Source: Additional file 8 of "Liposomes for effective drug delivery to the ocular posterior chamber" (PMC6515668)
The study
The authors load two plant compounds, berberine hydrochloride and chrysophanol, into liposomes, coat them with the dendrimer PAMAM G3.0 ("P-CBLs"), and test uptake, transport into the eye, safety and protection against oxidative damage.

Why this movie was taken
It is the P-CBLs condition of a cell test of reactive oxygen species (ROS); companion movies show the model group, a plain drug suspension and uncoated liposomes. Cells are human retinal pigment epithelial cells (ARPE-19) exposed to 200 µM H2O2 for 24 h and treated with P-CBLs (0.0044 µM berberine, 0.0018 µM chrysophanol); the exact order of exposure and treatment is not clear. They were loaded for 20 min with DCFH-DA, whose green fluorescence reports intracellular ROS (brighter means more). Single panel, live-cell imaging analyser; field 1.70 x 1.27 mm, scale bar 300 µm. The file has 4 frames, about 3 distinct; the frame interval and total time are not stated.

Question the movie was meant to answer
What is the intracellular ROS signal in oxidatively stressed cells given P-CBLs, and does it change over the recording?

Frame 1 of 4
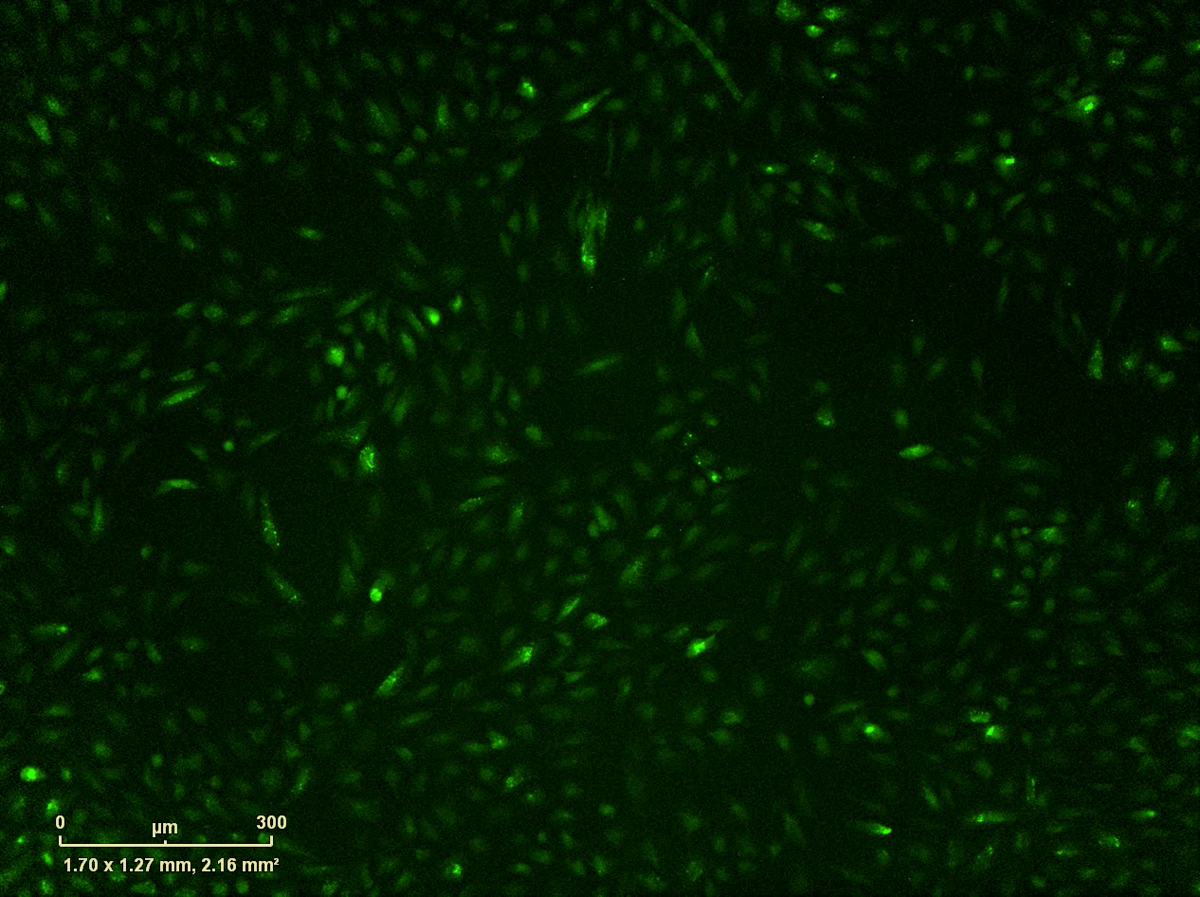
Retinal pigment epithelial cells normally form a sheet behind the photoreceptors, where light, oxygen and the digestion of shed outer segments make oxidants a constant burden. Catalase, glutathione peroxidases and Nrf2-driven genes are known to keep that burden down. Here H2O2, which crosses membranes readily, challenges these defences in ARPE-19 cells, and the test is whether P-CBLs delivering berberine and chrysophanol leave the cells with less ROS. Esterases trap DCFH inside cells, where oxidants, mostly with help from iron or peroxidases, convert it to fluorescent DCF. Because that step is essentially irreversible, brightness reports accumulated oxidation rather than the momentary H2O2 level.

At this point oxidation is low to moderate in most cells but very uneven: the majority glow faintly, while a scattered minority are much brighter. Most remain spread, oval or spindle-shaped, so the population still looks largely attached. Several of the brightest cells are compact and rounded, probably more stressed or detaching, though rounding also concentrates dye along the light path. Some cells carry bright puncta, possibly DCF in mitochondria or lysosomes, or autofluorescent granules. The sparse patches could reflect cell loss or uneven seeding. This frame alone cannot show protection; that needs the model group at matched exposure.

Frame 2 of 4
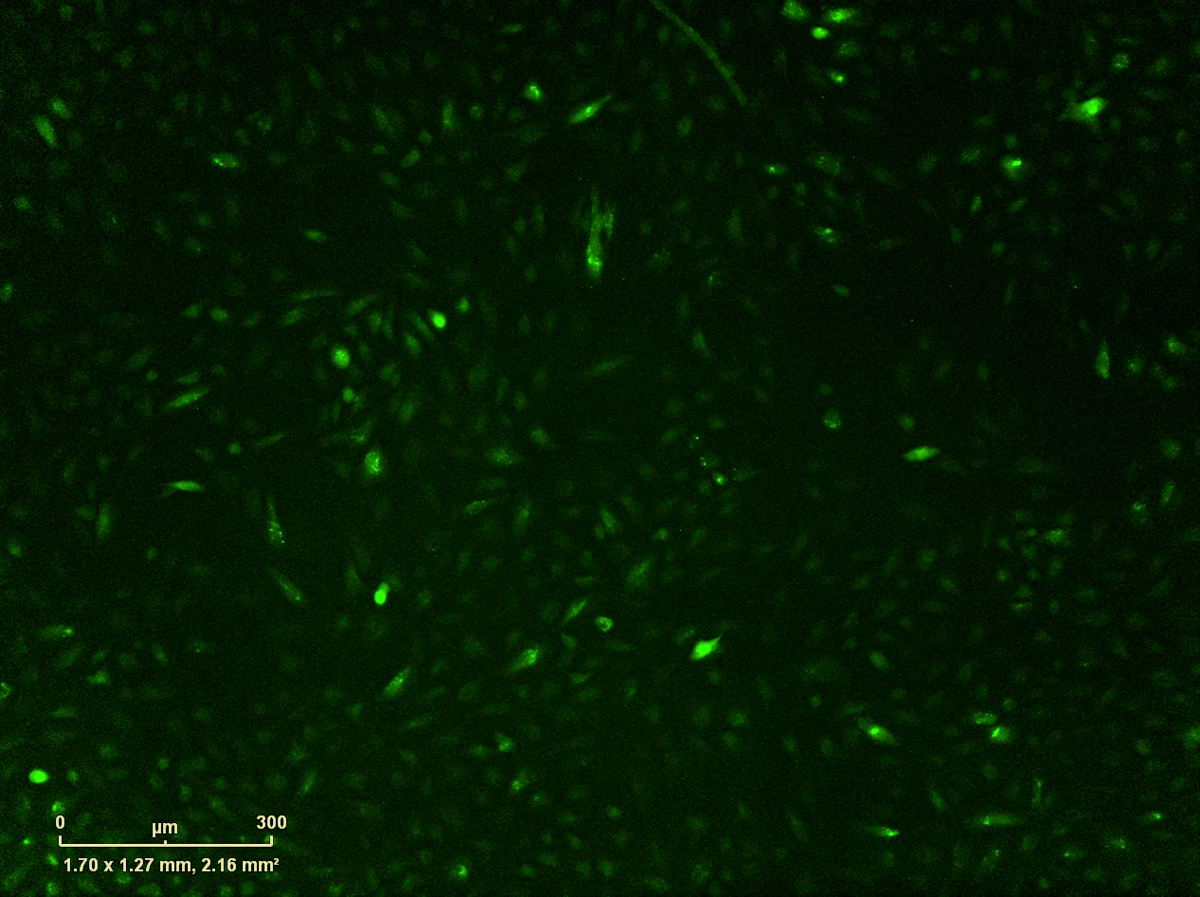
The population is diverging: most retinal pigment epithelial cells lose DCF signal, typically about a third of it, while a small minority (about 11 of some 600) gain it. The same faint cells can be found in nearly the same places, with roughly a fifth now near background. The gainers were already bright, including compact rounded cells and one with a tapered process, and they fill more evenly and intensely.

Because DCF is not readily reduced back, the dimming does not show ROS being removed. DCF crosses membranes and is poorly retained in cultured hepatocytes (PMC8147027), so leakage or bleaching probably outpaces new oxidation here too. Low ongoing ROS is not needed to explain it: in the companion model group most cells dim over the same step, by about a quarter. In the brightening minority, oxidation probably exceeds dye loss, perhaps because glutathione is depleted or peroxidase and iron activity is high. Their signal summed over the whole cell rises by up to about 60%, and the largest gainers do not shrink, so rounding or refocusing of the same dye is an unlikely explanation. A uniform drop in illumination could not produce both trends.

Neighbours largely keep their positions, so there is no clear sign of widespread detachment. The dimming cannot be credited to P-CBLs.

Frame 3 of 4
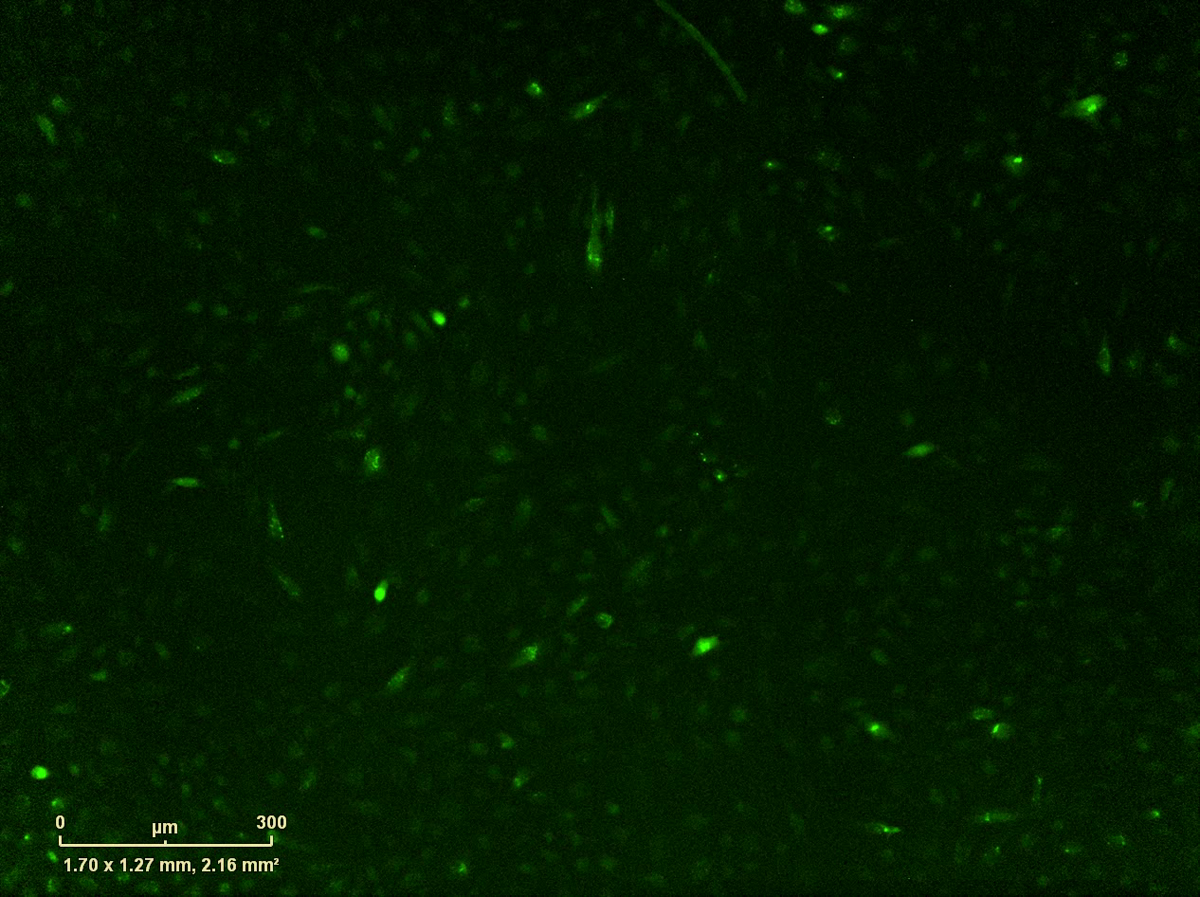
Dye loss now dominates almost the whole population: the spread retinal pigment epithelial cells lose roughly another quarter to 40% of their DCF signal, many fading into background, and the brighter spindle-shaped cells fade with them. The split noted earlier has therefore not widened. The cells that had just brightened reverse as well. The compact ones keep intense, near-saturated centres, but their summed signal falls by about 15 to 40%, so net gain has stopped even in the most oxidised cells. One bright cell no longer shows its tapered process, which has either retracted, as in a stressed cell, or faded below detection.

The brightest granular puncta outlast the diffuse signal around them, keeping over 90% of their contrast while the surrounding cytoplasm keeps about 70%; weaker puncta fade more nearly with the cell. This fits cytosolic DCF leaving or bleaching while dye trapped in organelles, or autofluorescent material, persists.

Cells mostly keep their positions, so detachment does not explain the fading. New oxidation is evidently too slow to replace lost DCF, but that is not specific to P-CBLs: model, free-drug and uncoated-liposome cells also fade over this step in their companion movies. Leakage, bleaching, exhausted probe or injured membranes could each contribute, so the fading itself is no evidence of P-CBL protection.

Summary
Retinal pigment epithelial cells hold H2O2 in check with catalase, peroxidases and glutathione. DCFH trapped inside them is oxidised almost irreversibly to fluorescent DCF, so signal reflects accumulated oxidation minus dye lost by leakage or bleaching. The frame interval is unknown, so times are frame numbers.

In frame 1, most cells carry weak DCF signal and a scattered minority are much brighter, showing that oxidation, dye loading or both differ widely between cells. By frame 2 most cells lose about a third of their signal, while about 11 of some 600, mostly already bright, gain, so DCF formation still exceeds loss in them. By frame 3 the dimming reaches nearly all cells, including those that had brightened; compact cells keep intense centres but lose summed signal, and only the strongest puncta hold. Frame 4 repeats frame 3, so it adds no time point.

Most recognisable cells keep their positions, so widespread detachment does not explain the decline. The likely process is dye loss outpacing new oxidation. Cells in the model, free-drug and uncoated-liposome movies also fade, typically by about 40 to 70% from frame 1 to frame 3, so the decline is not a P-CBL effect.

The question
The movie answers partly. The DCF signal in P-CBL-treated cells is mostly low to moderate with a bright minority (frame 1), and it changes: a typical cell loses about half or more by frame 3, despite transient brightening in a few. This describes the reporter clearly but not ROS itself. DCF is not readily reduced back, so fading cannot show that ROS is being cleared; slow new oxidation, leakage (DCF is poorly retained in hepatocytes, PMC8147027), bleaching or probe exhaustion could contribute.

The starting level is more informative. Typical frame 1 cell signal is highest in the model group, lower with free drug, lower again with uncoated liposomes and lowest with P-CBLs, at about a third of the model. That order is what protection would give, but the gap between P-CBLs and uncoated liposomes is small. Each group is a single field, matched exposure is not stated, and the P-CBL field shows fewer detectable cells, so loading, density or loss of cells could contribute. Berberine pretreatment at 3 µM is known to lower H2O2-induced ROS in another retinal pigment epithelial line (PMC6032421), but the dose here is several hundred times lower. Replicate fields, unstressed cells, empty carriers and the exposure order are needed.

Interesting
1. A few cells brighten between frames 1 and 2 while neighbours fade, then dim by frame 3, most clearly one large branched cell and the cell with the tapered process. Their summed signal rises by roughly 40 to 60%, which points to new oxidation, perhaps with depleted glutathione, more than to shape or focus. Confidence is high that they brighten, low on cause. Test: ratiometric roGFP or HyPer with a volume dye and a glutathione probe.

2. One bright cell shows a tapered process in frames 1 and 2 that is gone in frame 3, and another goes from a mottled, pointed oval in frame 1 to a rounder ring with a dark centre in frames 2 and 3. These could be retraction, vacuole formation or early death in oxidised cells. Confidence is low, with so few cells and frames. Test: frequent phase imaging with annexin V, propidium iodide and an actin label.

3. The brightest puncta persist after diffuse signal fades, while weaker ones fade with it. They could be DCF in mitochondria or lysosomes, autofluorescent granules, or drug, since berberine fluoresces inside cells and was imaged that way in HepG2 cells at 30 µM (PMC6487271), though the dose here is far lower. Confidence is moderate that they persist, low on identity. Test: organelle dyes, dye-free cells, and empty or drug-only liposome controls.

